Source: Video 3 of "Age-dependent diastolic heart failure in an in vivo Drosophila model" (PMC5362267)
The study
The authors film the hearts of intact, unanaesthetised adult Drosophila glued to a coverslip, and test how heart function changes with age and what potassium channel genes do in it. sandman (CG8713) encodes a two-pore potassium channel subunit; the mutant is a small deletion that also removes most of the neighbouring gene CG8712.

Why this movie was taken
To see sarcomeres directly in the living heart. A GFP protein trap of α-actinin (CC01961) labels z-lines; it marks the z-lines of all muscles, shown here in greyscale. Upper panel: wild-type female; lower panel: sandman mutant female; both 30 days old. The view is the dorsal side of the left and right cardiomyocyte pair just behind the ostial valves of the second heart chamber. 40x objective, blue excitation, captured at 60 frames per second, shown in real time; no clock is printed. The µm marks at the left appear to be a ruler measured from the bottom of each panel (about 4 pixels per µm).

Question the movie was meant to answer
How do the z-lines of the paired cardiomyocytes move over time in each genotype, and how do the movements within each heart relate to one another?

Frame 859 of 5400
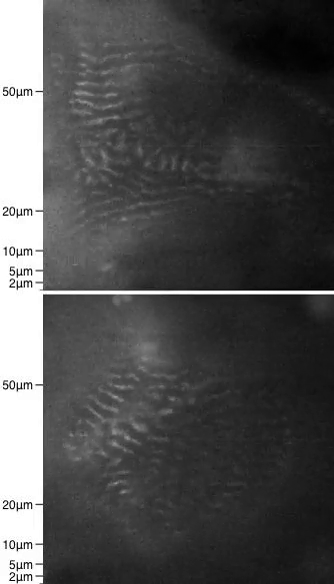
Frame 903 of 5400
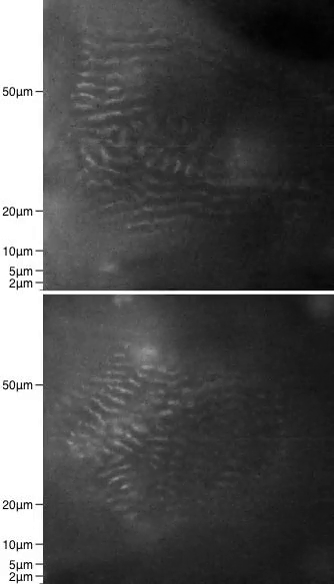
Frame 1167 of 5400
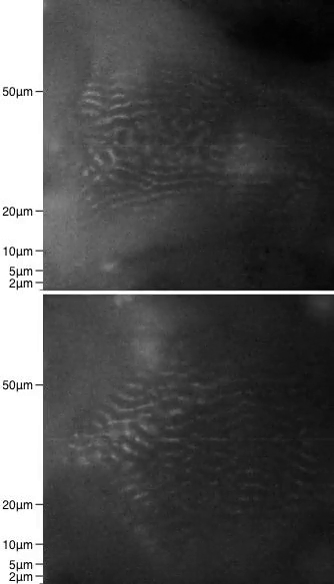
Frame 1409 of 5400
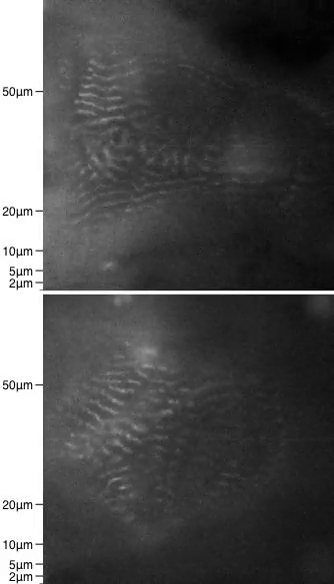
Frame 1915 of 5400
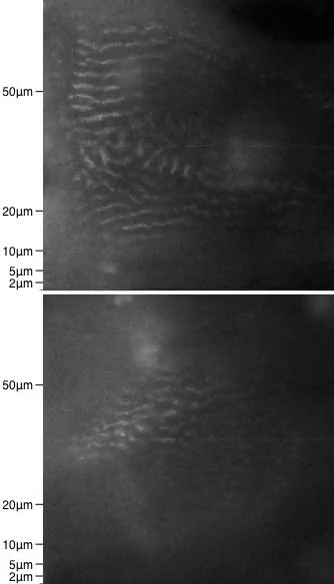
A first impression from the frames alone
The contracted mutant wall quivers in local patches that the two cells do not share. Seen: in every hold the cells stay drawn in while groups of z-lines move by about 0.15-0.25 µm. Near neighbours are partly in step, but opposite flanks are almost unrelated (about -0.4 to +0.15, against -0.7 to -0.9 during beats). The quiver is absent in open rests, so it is not just camera noise or tracking error. Inference: small groups of sarcomeres are activated, or yield, independently on a tonically contracted background. This would be fibrillation seen at the z-line level in an intact, unanaesthetised heart. Because coupling works in the beats just before, the loss of coordination depends on state and not on anatomy.

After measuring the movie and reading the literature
Clenched mutant fly heart keeps quivering in patches
In all 11 long contractions of one sandman mutant fly heart, small patches of muscle kept moving by about a fifth of a micrometre, much less in step with their surroundings than during beats; the original paper already reports this out-of-phase state, and its cause was not tested here.

What cannot be tested comes first. This is one mutant heart, available at 6.67 Hz, with few readable patches on the lower flank and no calcium signal. The cause of the quiver, its frequency and its spread among flies are out of reach here.

A heart muscle that stays clenched could be locked stiff or still working. This one is still working. In 11 of 11 contracted holds the z-lines quiver, with a median SD of 0.178 µm, against 0.249 in beats, 0.063 in open rests and 0.034 for measured noise laid on a still image. The strict rests were chosen to be quiet; unchosen rests were quieter than holds too.

The quiver is local. In 11 of 11 holds, patches on the same side share less motion than in any of the 8 beat bouts, both at 3-5 µm (0.36-0.56 against 0.61-0.76) and at 7-9 µm (0.00-0.39 against 0.41-0.71). Noise alone gives about zero beyond 3 µm. So coordination is lost inside one side of the heart and not only between left and right. The two ends of one flank agree with this on average (0.05 against 0.60), though single bouts overlap.

Two claims did not hold. The flanks are not simply unrelated: 10 of 11 holds are negative (pooled -0.35 against -0.58 in beats), overlapping with single beat bouts. Yet that leftover is weak: 56% of 260 steps in unison, p = 0.054, and in the arrested heart of Video 2 only 2 of 6 blocks show it. And whether patches cross the midline depends on whole-field motion: r is positive in 11 of 11 holds before its removal and slightly negative after.

The main finding is the paper's own. Its text describes a 'fibrillatory state during extended systoles', and Figure 6D plots the change from coherent beats to quiver at 60 fps, with four mutants imaged. New here is the distance map, and the remark that the paper's coherence, a product of velocities, falls 12-fold, about 7-fold of it through smaller movement.

Independent activation stays an inference. A passive patch is dragged by an active neighbour, and sarcomeres elsewhere fall out of step without uneven calcium. Nor does this movie show that the quiver needs the mutation: one contracted wild-type pause gave 0.168 µm, on 12 samples that may be strobed beats. Full-rate tracking with a calcium indicator in several flies of both genotypes would decide.

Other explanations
1. Camera, codec or tracking noise. Against: 0.034 µm in the matched synthetic, 0.063 in rests, 0.178 in holds. Under 3%.

2. Whole-fly or focus movement. Against: it would be shared, but hold PC1 carries 19% and near-neighbour correlation stays 0.28-0.46 at 3-5 µm after the common part is removed, against 0.01-0.23 in rests. For: some shared motion exists and it alone may produce the cross-midline likeness. 3% as main cause.

3. Fast coordinated motion missed by sampling. Zero-lag correlation survives aliasing for simultaneous motion, and the 60 fps figure agrees. A fast travelling wave or fixed delay is not excluded; only 150-ms lags were tested, none found. 10%.

4. Contractile auto-oscillation or tug-of-war among sarcomeres without local calcium events. Precedents in checks. Cannot be separated here. 40-50%.

5. Smaller movements by themselves lower correlation. Against: holds far exceed noise, and equal-amplitude patches still differ (0.20 v 0.62, but 6 beat pairs). 5%.

6. Weak residual beats, or mechanical load-sharing round the tube, under the local quiver. For: -0.35. Against: 0.56 unison, p = 0.054. It adds to the main account.

7. Wild type also quivers in a contracted pause. One pause gave 0.168 µm on 12 samples, as large as mutant holds; possibly strobed beats. Cannot tell, so I do not claim that the quiver is mutant-specific from this movie.

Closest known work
PMC5362267 (source, opened): nearest. Same movie and same conclusion. What is left as new is only the distance map within a flank and the split of coherence into amplitude and correlation.

PMC11327019 (opened in passages): beating mouse heart in vivo, neighbouring sarcomeres partly asynchronous (index about 0.3-0.5); in cultured rat cells local calcium is synchronous while sarcomeres are not. Differs: mouse, normal beats.

PMC13574337 (opened in passages): human stem-cell cardiomyocytes, stochastic tug-of-war among sarcomeres. Differs: culture, paced by contraction cycles.

PMC7687892 (opened in passages): about 7 Hz calcium-independent sarcomere oscillation in warmed rat cells. Differs: heat, culture.

PMC5459509 (opened in passages): fly KCNQ and sei mutants, action-potential bursts matching fibrillatory wall movement 1:1. Differs: whole wall, no z-lines.

PMC7532212: abstract only, oscillation at intermediate activation.

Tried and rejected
Patches that ignore the midline: withdrawn, since removing whole-field motion turns cross-midline r slightly negative. Residual left-right unison as a replicated finding: withdrawn (2 of 6 blocks in Video 2; p = 0.054). Larger window: smooths over about 6 µm and inflates neighbour likeness. Strain instead of displacement: weak (0.39 beats, 0.19 holds, -0.04 rests), poor lower-flank contrast. Travelling wave at 150-ms lag: none. Quiver spectrum: not recoverable. Static-blob control: too blurred. Wild-type contracted pause: 12 samples. Contracted runs in the still-beating sandman heart of Video 2: none met the length rule. Full-rate file: not available.

